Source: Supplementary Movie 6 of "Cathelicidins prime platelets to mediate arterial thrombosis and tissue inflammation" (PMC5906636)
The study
The authors ask whether cathelicidins, antimicrobial peptides found in neutrophils (LL-37 in humans, CRAMP in mice), affect platelets, thrombosis and inflammation.

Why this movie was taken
Platelets from wild-type donor mice were labelled with rhodamine, treated outside the body with CRAMP (20 µmol/L, 20 min), washed, and injected (10 million per mouse) into an anaesthetised recipient whose cremaster muscle had been surgically exposed, which causes trauma-induced inflammation. The movie legend says wild-type recipients; the main text says LysM-eGFP mice. The companion Movie 5 shows vehicle-treated platelets. Single greyscale panel, intravital epifluorescence, 20x water-immersion objective; the bright signal should be rhodamine-labelled platelets. The legend says inflamed postcapillary venules; those studied were 20–40 µm wide. Real-time video; the printed clock runs from 17:17:19:76 to 17:17:57:76, 38 s. No scale bar; the minutes since injection are not stated for this clip.

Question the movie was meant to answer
How do the transfused, CRAMP-treated platelets behave in the vessel and at its wall?

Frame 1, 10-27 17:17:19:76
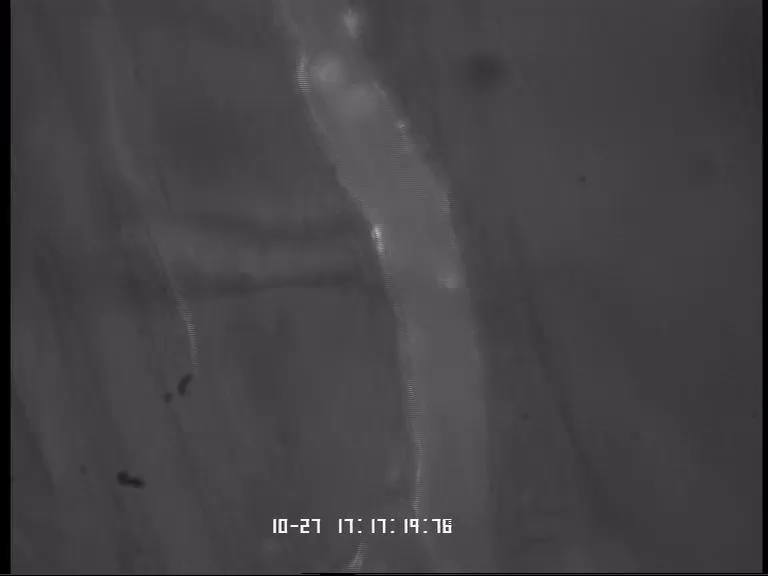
This is a small vein draining the mouse cremaster muscle, an endothelial tube carrying red cells, leukocytes and platelets between muscle fibres. Resting platelets normally pass healthy endothelium without sticking, because endothelial nitric oxide and prostacyclin keep them quiet. Surgical trauma is known to change this: venular endothelium displays P-selectin and other adhesion molecules, and rolling leukocytes offer further docking sites through PSGL-1.

The experiment asks whether prior contact with CRAMP, a peptide neutrophils can release, changes how platelets behave here. Because the donor platelets were washed after treatment, any difference from vehicle should mainly reflect a change in the platelets themselves. Ten million are probably under 1% of the recipient's circulating pool, so most platelets present are unlabelled.

Rhodamine signal is already concentrated at the vessel wall: a compact, elongated deposit sits on one side, a fainter patch lies opposite, and softer clusters occupy the upper segment. These are probably platelets attached singly or in small groups, perhaps some on unseen leukocytes, but one frame cannot separate firm adhesion from rolling or passing cells. The lumen glows diffusely above the muscle, consistent with blurred, fast-moving or out-of-focus platelets, though free dye could contribute. No labelled mass blocks the vessel.

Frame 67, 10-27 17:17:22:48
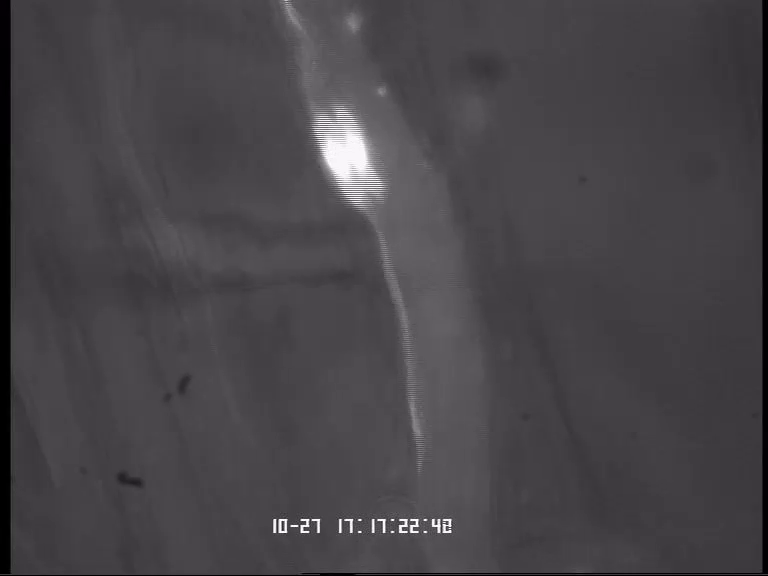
The inflamed wall is already slowing small labelled bodies when flow carries a large rhodamine-bright mass into this segment; it was absent 0.2 s earlier. Its size suggests an aggregate of many platelets, perhaps containing leukocytes, far more than a single 1–2 µm mouse platelet, though saturation enlarges it. It arrives moving, so it probably formed upstream. Fibrinogen bridges between αIIbβ3 integrins could hold it together, but reports conflict on whether cathelicidin activates αIIbβ3 or aggregates platelets (PMC10114025), and clumping before injection is also possible.

The earlier wall deposit does not detach and vanish: it holds briefly, moves along the wall, pauses again for about a quarter of a second, then runs on, about 3 vessel diameters in 1.1 s (roughly 60–115 µm/s in a 20–40 µm venule). The patch opposite moves downstream at a similar pace. Such stop-and-go travel, far slower than free flow, fits small platelet groups tethering through short-lived bonds on both walls. Two larger, soft bodies creep down the upper segment like rolling leukocytes, possibly carrying platelets or expressing eGFP. Two spots on one upper wall hold their places from the start, making them the best candidates for firm adhesion. A smaller bright mass passes freely at about 21:12–21:36, and another body passes through the neighbouring venule.

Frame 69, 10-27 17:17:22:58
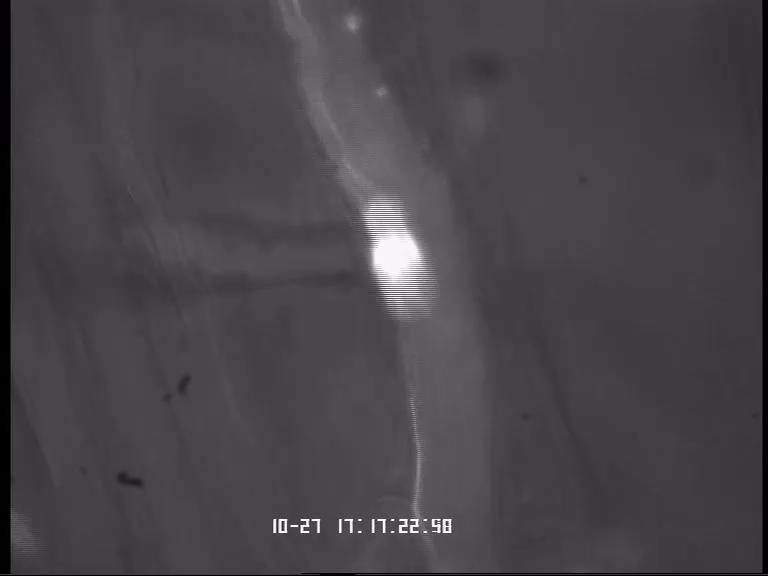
Blood flow is carrying the rhodamine-bright mass along the venule without the wall capturing it. In 0.08 s it travels about 1.4 vessel diameters downstream, roughly 340–680 µm/s if this venule is 20–40 µm wide. That is below the mean centreline velocities of 1,600–2,200 µm/s measured in mouse cremaster venules about 30 µm wide (PMC4396399), as expected for a large body near the side of the lumen, but well above the pace of the wall-bound cells seen here. Drag is probably overwhelming any P-selectin or integrin bonds, though brief wall contacts remain possible.

The mass stays in one piece, consistent with platelets already cross-linked upstream or before injection, and leaves no obvious bright deposit where it was. It fills roughly half the lumen and does not block the vessel.

Two small labelled spots near the upper wall barely shift, meaning attached or very slow cells, perhaps platelets on leukocytes. The thin wall-side line ahead of the mass may be streaming platelets or the vessel edge lit by the mass.

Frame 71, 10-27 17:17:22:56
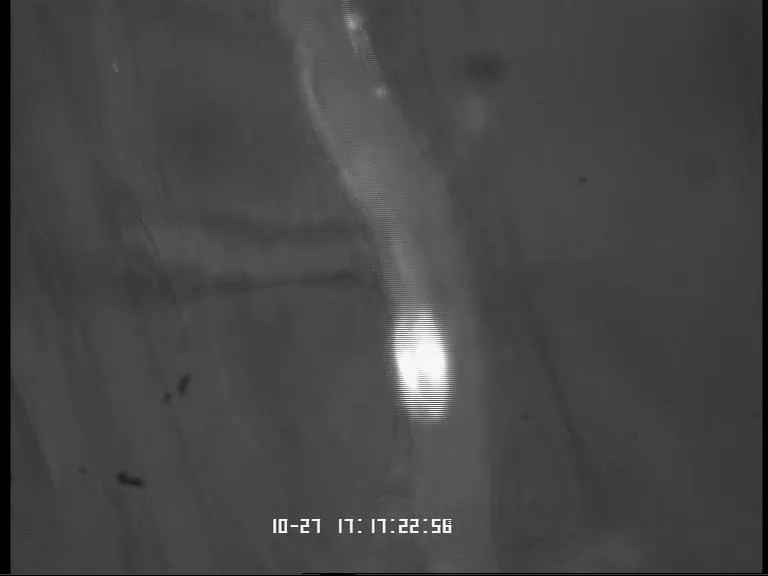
Blood flow keeps sweeping the rhodamine-labelled mass downstream, about 1.4 vessel diameters in the 0.08 s since the last frame, still on the same side of the lumen and without arrest. For a 20–40 µm venule that is roughly 360–720 µm/s, essentially the speed of the previous step, so the wall exerts no measurable brake and sustained tethering is unlikely.

The mass still travels as one unit, so whatever joins its platelets, perhaps fibrinogen–αIIbβ3 bridges, withstands this shear. Its two-lobed look is not evidence of joined clumps: each video field shows a single compact oval, and the two fields record it at successive positions. A faint trail could be smaller labelled platelets or blur.

The bright downstream line has vanished even as the mass approaches, favouring fast-passing platelets over a lit vessel edge. A new streak appears along the opposite upper wall, beside the two spots that hold their positions, which remain the best candidates for attached or very slow cells.

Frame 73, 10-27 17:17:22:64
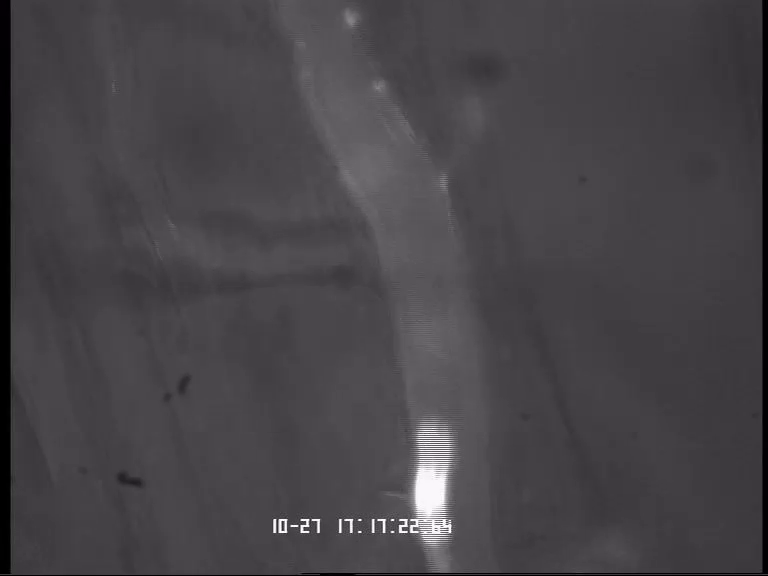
Blood flow has nearly carried the rhodamine-labelled mass out of this segment, and the endothelium has not captured it. It covers another 1.5 or so vessel diameters in 0.08 s, roughly 370–740 µm/s in a 20–40 µm venule. Its speed has stayed within about 10% over four successive steps, so no braking by the wall is visible.

The mass looks narrower and longer, with a bright extension ahead. Shear may be stretching a loosely bonded aggregate or turning it end-on to flow, although displacement between interlaced fields also lengthens it. The faint trail is gone and no bright fragment remains at the wall, so shedding is not evident.

Upstream, the two labelled spots persist without moving downstream; their slight opposite shift probably reflects vessel motion, strengthening the case for adhesion. Short streaks now lie farther along that wall, consistent with other platelets slipping past.

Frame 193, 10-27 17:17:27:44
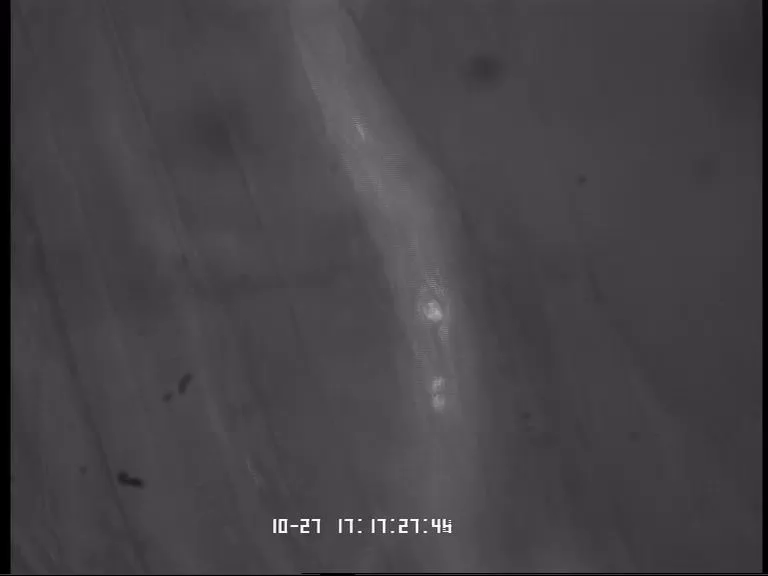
The venule wall now slows a large rounded cell to a standstill while flow clears the rhodamine-labelled masses and the lumen stays open. The soft body that had been creeping down the upper segment, at about half a vessel diameter per second (roughly 10–20 µm/s in a 20–40 µm venule), reaches the bend by about 23:3 and holds there for some three seconds. It then lurches about half a diameter downstream in less than 0.1 s, pauses for about 0.3 s, and rolls on at 17–35 µm/s. Creep, arrest and sudden release fit a few adhesive bonds breaking together, probably selectins with brief integrin help. Its rounded, grainy outline, wider than a single platelet, suggests a leukocyte carrying platelets or an aggregate; eGFP or transferred dye is also possible. Farther downstream lies a paired body.

A second large mass sweeps past at about 23:6–23:9, roughly 440–880 µm/s, without dislodging the cell held at the bend or leaving a deposit. Most labelled traffic remains free-flowing.

The two upper-wall spots hold their places until about 24:2, more than four seconds in all. Focus then shifts, so their loss does not show detachment.

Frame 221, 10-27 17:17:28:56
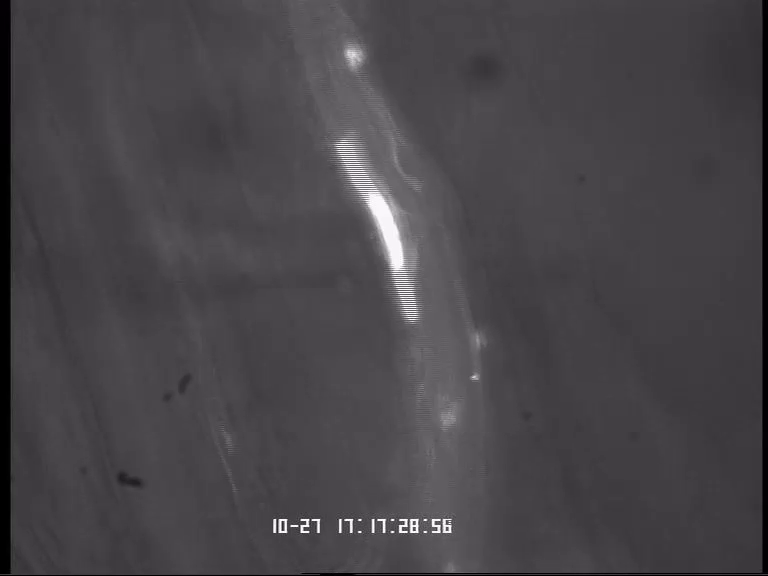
The inflamed venule carries rhodamine-labelled platelets in two regimes: slow interaction with the wall and fast free flow. The rounded body just below the bend can be followed throughout: it creeps about 1.4 vessel diameters downstream in 1.12 s, briefly slowing and then speeding up. That is roughly 25–50 µm/s in a 20–40 µm venule, and the uneven pace fits selectin bonds repeatedly forming and breaking. A second body enters upstream, along the wall opposite the masses' path, at a similar speed. Both are probably leukocytes carrying platelets or small aggregates, though eGFP could contribute. Farther down that wall, one labelled spot has barely moved for about 0.4 s, too briefly to prove adhesion, and a smaller one has just appeared.

Meanwhile flow sweeps through two bright masses within a second, one at about 27:7 and another now on the same side as the first, without carrying off the rolling body. The doubled, comb-edged image shows this one moving between video fields at roughly 750–1,500 µm/s, so its true length is nearer one vessel diameter. Large aggregates therefore appear repeatedly, probably formed upstream or before injection; the lumen remains open.

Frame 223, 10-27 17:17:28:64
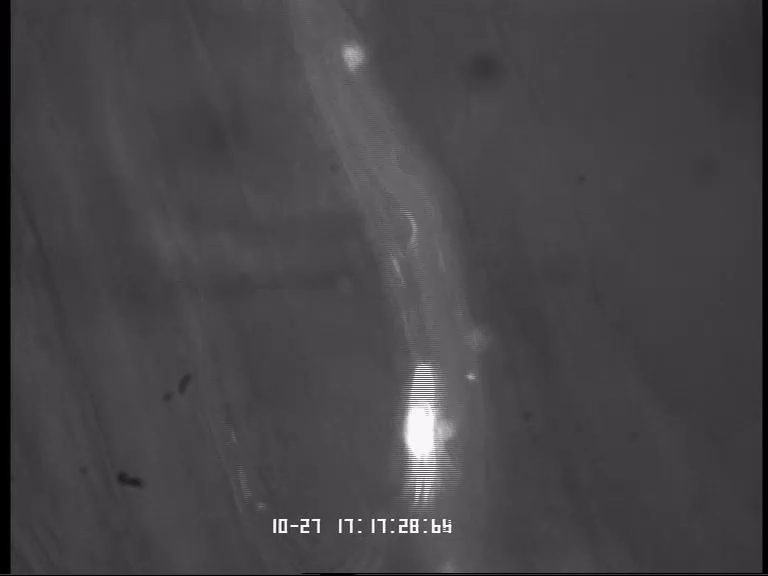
Flow carries the rhodamine-labelled mass past a slow, wall-interacting cell, and neither the wall nor that cell captures it. The mass covers nearly 3 vessel diameters in 0.08 s, or roughly 700–1,400 µm/s in a 20–40 µm venule. This is about twice the speed of the first mass followed in detail, so labelled aggregates do not all travel at one pace; path through the lumen or pulsing flow could explain the difference. It now looks shorter and broader, so it may be rotating or relaxing as shear changes beyond the bend, although focus could do the same.

The rounded body beside it advances only about 0.15 diameter, still at rolling-like speed. It is not swept away, so its adhesive bonds probably hold against the brief disturbance. The upstream body scarcely moves, perhaps pausing between bonds.

The smaller wall spot stays in place and its neighbour dims without clearly leaving. The line that linked them vanishes, which suggests a passing platelet. Thin streaks follow the mass, but whether they are shed fragments or independent platelets is unresolved.

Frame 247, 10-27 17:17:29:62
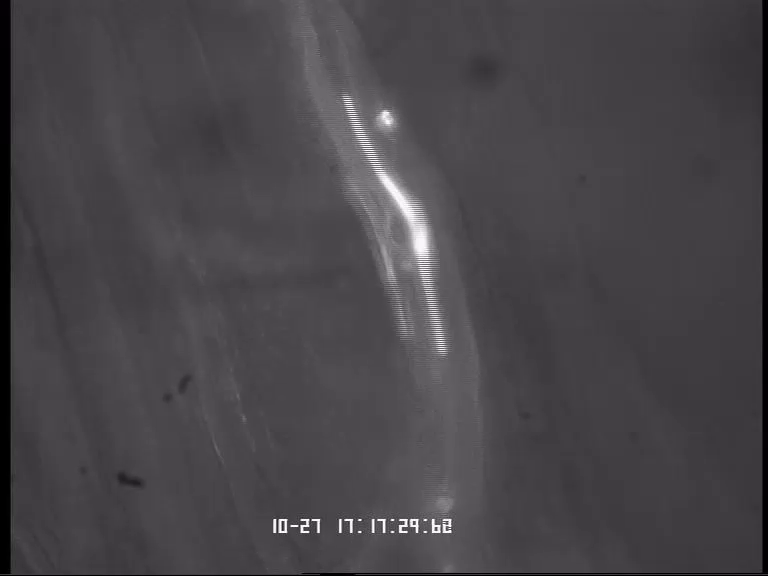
Selectin-like rolling continues while fast traffic passes. The rhodamine-labelled mass clears within 0.2 s and leaves no deposit. The two rounded bodies each move about 0.9 vessel diameter in about a second (roughly 18–36 µm/s in a 20–40 µm venule). The downstream one creeps steadily, while the upstream one stalls, jumps about 0.4 diameter in some 0.16 s, then slows again, as expected when few bonds hold a cell. In surgically exposed mouse cremaster, early leukocyte rolling depends on endothelial P-selectin (PMC4396399), so that bond is the likeliest. The upstream body now looks like a clump of bright points, favouring several platelets on a leukocyte or a small aggregate, though sharper focus contributes.

The small wall spot I called stationary is gone within 0.2 s, so it was probably only transiently held. At the bend, labelled streaks repeatedly curve around a dark patch about a third of the vessel wide, possibly an unlabelled adherent leukocyte. A spot lingers about half a second at its downstream edge, possibly a captured platelet.

A thin bright streak now runs mid-lumen, probably a smaller aggregate at about 1,000–1,900 µm/s and drawn out by motion.

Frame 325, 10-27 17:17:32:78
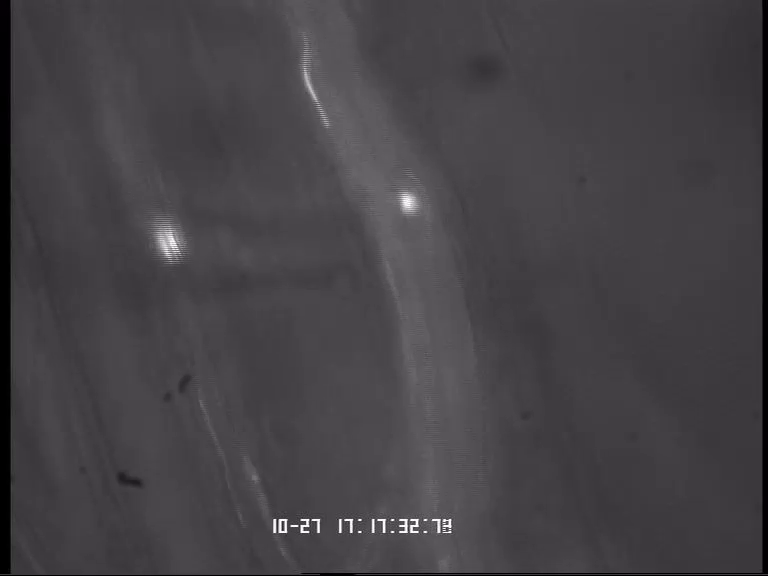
The inflamed wall slows one rhodamine-labelled clump almost to a halt and then releases it, while its neighbours stream past. Its advance falls to about 0.1 vessel diameter over the second after 30:16 (roughly 2–4 µm/s), then rises to about 0.6 diameter per second (12–25 µm/s). A near-stop followed by renewed rolling suggests that adhesive bonds briefly accumulated and then broke, possibly P-selectin–PSGL-1 with brief integrin engagement; there is no lasting arrest. The clump's bright points rearrange without separating, as expected if a leukocyte carrying platelets, or a small aggregate, tumbles as it rolls, though focus changes contribute.

The mid-lumen aggregate clears within about half a second and leaves no deposit. The spot at the bend is no longer distinct, weakening the idea of lasting capture, though focus shifted. The downstream rounded body is also lost, either by rolling on or by defocus. Other platelets still streak along the opposite wall at perhaps 650–1,300 µm/s, and another large labelled body moves through the neighbouring vessel. The lumen stays open.

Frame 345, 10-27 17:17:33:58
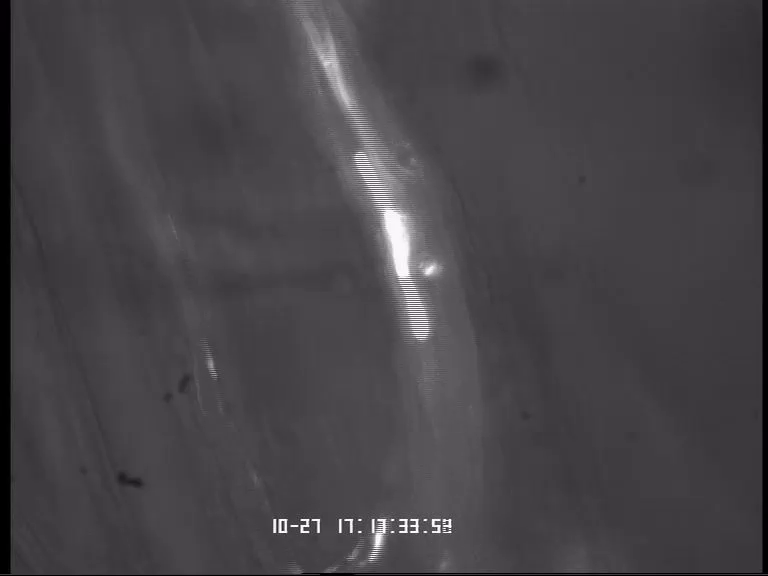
The inflamed wall holds the rolling rhodamine-labelled clump through an abrupt pause while large aggregates rush past. The clump first speeds up, covering about 0.55 vessel diameter in 0.32 s (roughly 35–70 µm/s in a 20–40 µm venule), slows by degrees, then stays put from about 33:36 to 33:52. This run-and-pause pattern fits a few selectin bonds breaking and re-forming, and shows looser attachment than its near-halt suggested. The pause is too short to call firm adhesion.

Another large mass, absent at 33:36, now passes beside the clump without dislodging it. The offset between its two video fields gives about 800–1,600 µm/s, so the mass is free-flowing. A fainter, elongated labelled group follows close behind, suggesting that aggregates travel in trains, perhaps released or broken up upstream.

Near the bend, one streak hooks around a dark patch, now faintly rimmed with signal. This favours an unlabelled adherent leukocyte, perhaps carrying a few labelled platelets, although a branch mouth remains possible. The lumen remains open.

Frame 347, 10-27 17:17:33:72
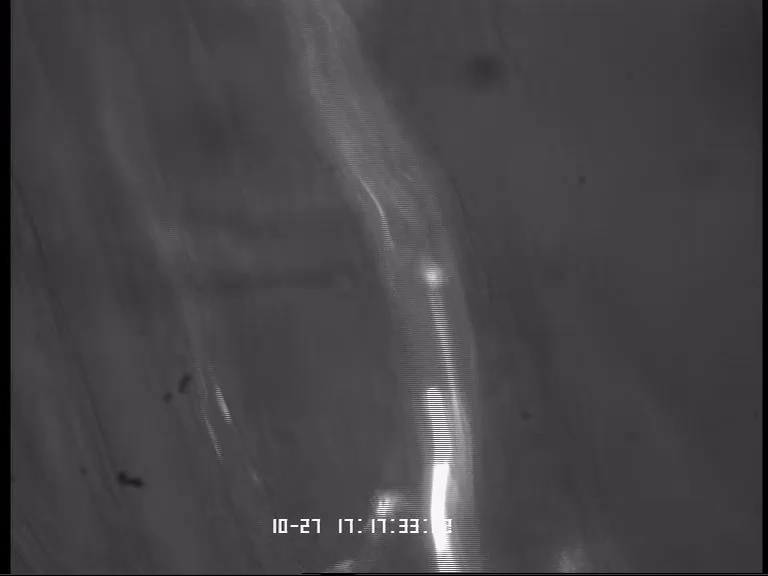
The inflamed wall keeps its hold on the rolling clump while free aggregates rush past. The clump has barely begun to move again, advancing about 0.05 vessel diameter in 0.08 s (roughly 10–25 µm/s in a 20–40 µm venule). Its pause was therefore brief, again fitting a few adhesive bonds breaking and re-forming rather than firm adhesion. It looks softer now, probably from defocus.

Flow has carried the large mass about 3.5 diameters beyond the clump. At the 800–1,700 µm/s given by its displacement, this is where the mass seen beside the clump should now be, so it is probably the same body, released by neither wall nor clump because neither caught it. No deposit remains where it passed.

The straight line below the clump moves between video fields and lies where the fainter following group should have arrived, so it is probably that group passing rather than a membrane tether. Another labelled cluster appears in what may be a side vessel near the downstream end. The dark patch at the bend is no longer distinct, so its identity stays open.

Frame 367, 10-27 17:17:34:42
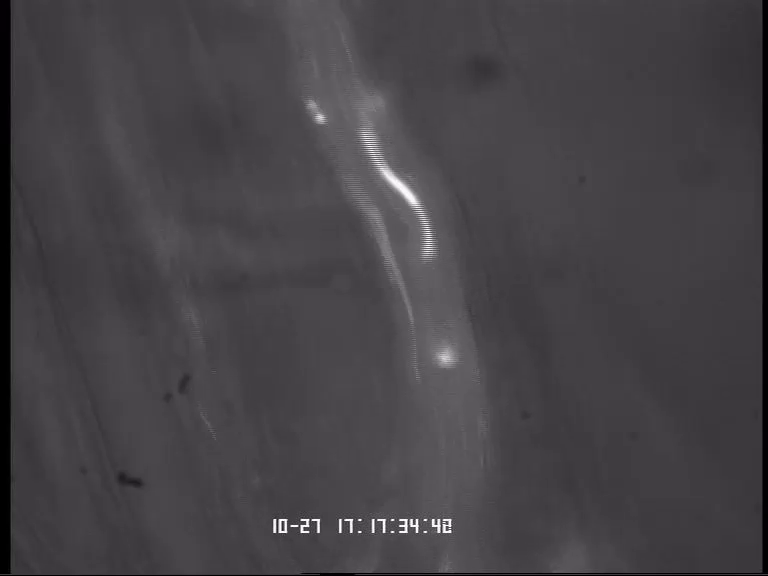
The inflamed wall keeps the labelled clump rolling, now with no full stop. It advances about one vessel diameter in 0.80 s (roughly 25–50 µm/s in a 20–40 µm venule), in uneven steps. This suggests that bond turnover has loosened since the pause, with release outpacing the formation of lasting bonds. Upstream, a soft body at the wall appears and creeps downstream over about 0.25 s, probably a second rolling leukocyte carrying platelets.

The earlier large mass has gone without leaving a deposit. Flow now brings a compact aggregate through the bend. Its S-shaped streak is mostly a motion track rather than a thread: the offset between video fields implies about 650–1,300 µm/s. It and a fainter wall-side stream pass on either side of the dark patch, favouring an unlabelled cell in the lumen over a branch mouth, though this remains a guess.

A pair of labelled spots has appeared at the opposite upper wall within the last 0.2 s, too recently to show whether they are adherent.

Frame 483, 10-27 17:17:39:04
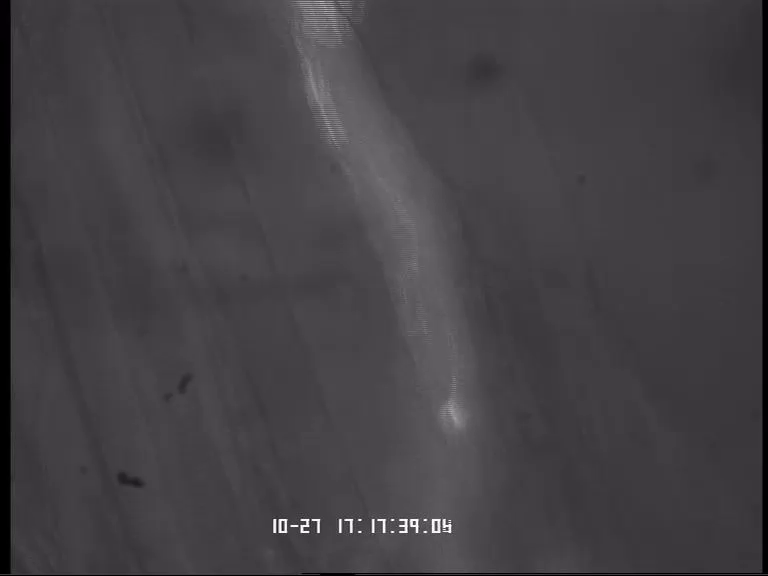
The inflamed wall is slowing the rolling clump almost to arrest, so its adhesive bonds now seem to outlast the pull of flow, reversing the loosening I described. The clump advances about 0.45 vessel diameter in the first 0.76 s (roughly 12–25 µm/s in a 20–40 µm venule), then at most about 0.15 diameter over the last 3 s (no more than about 1–2 µm/s), some of it tissue movement. Such deceleration is known when selectin-bound leukocytes activate integrins, but this movie cannot identify the bonds, and firm adhesion is unproven over this time. The clump briefly shows two or more bright points, then one blurred body: tumbling, a passing platelet or defocus could explain this.

One of the paired upper-wall spots persists for 0.76 s before becoming indistinct. At the bend, a small labelled spot barely moves for 0.8 s, then is no longer distinct; a streak hooks through that site, suggesting locally disturbed flow. Flow meanwhile brings another large, comb-edged mass in from upstream. Most labelled platelets still stream freely, and the lumen stays open.

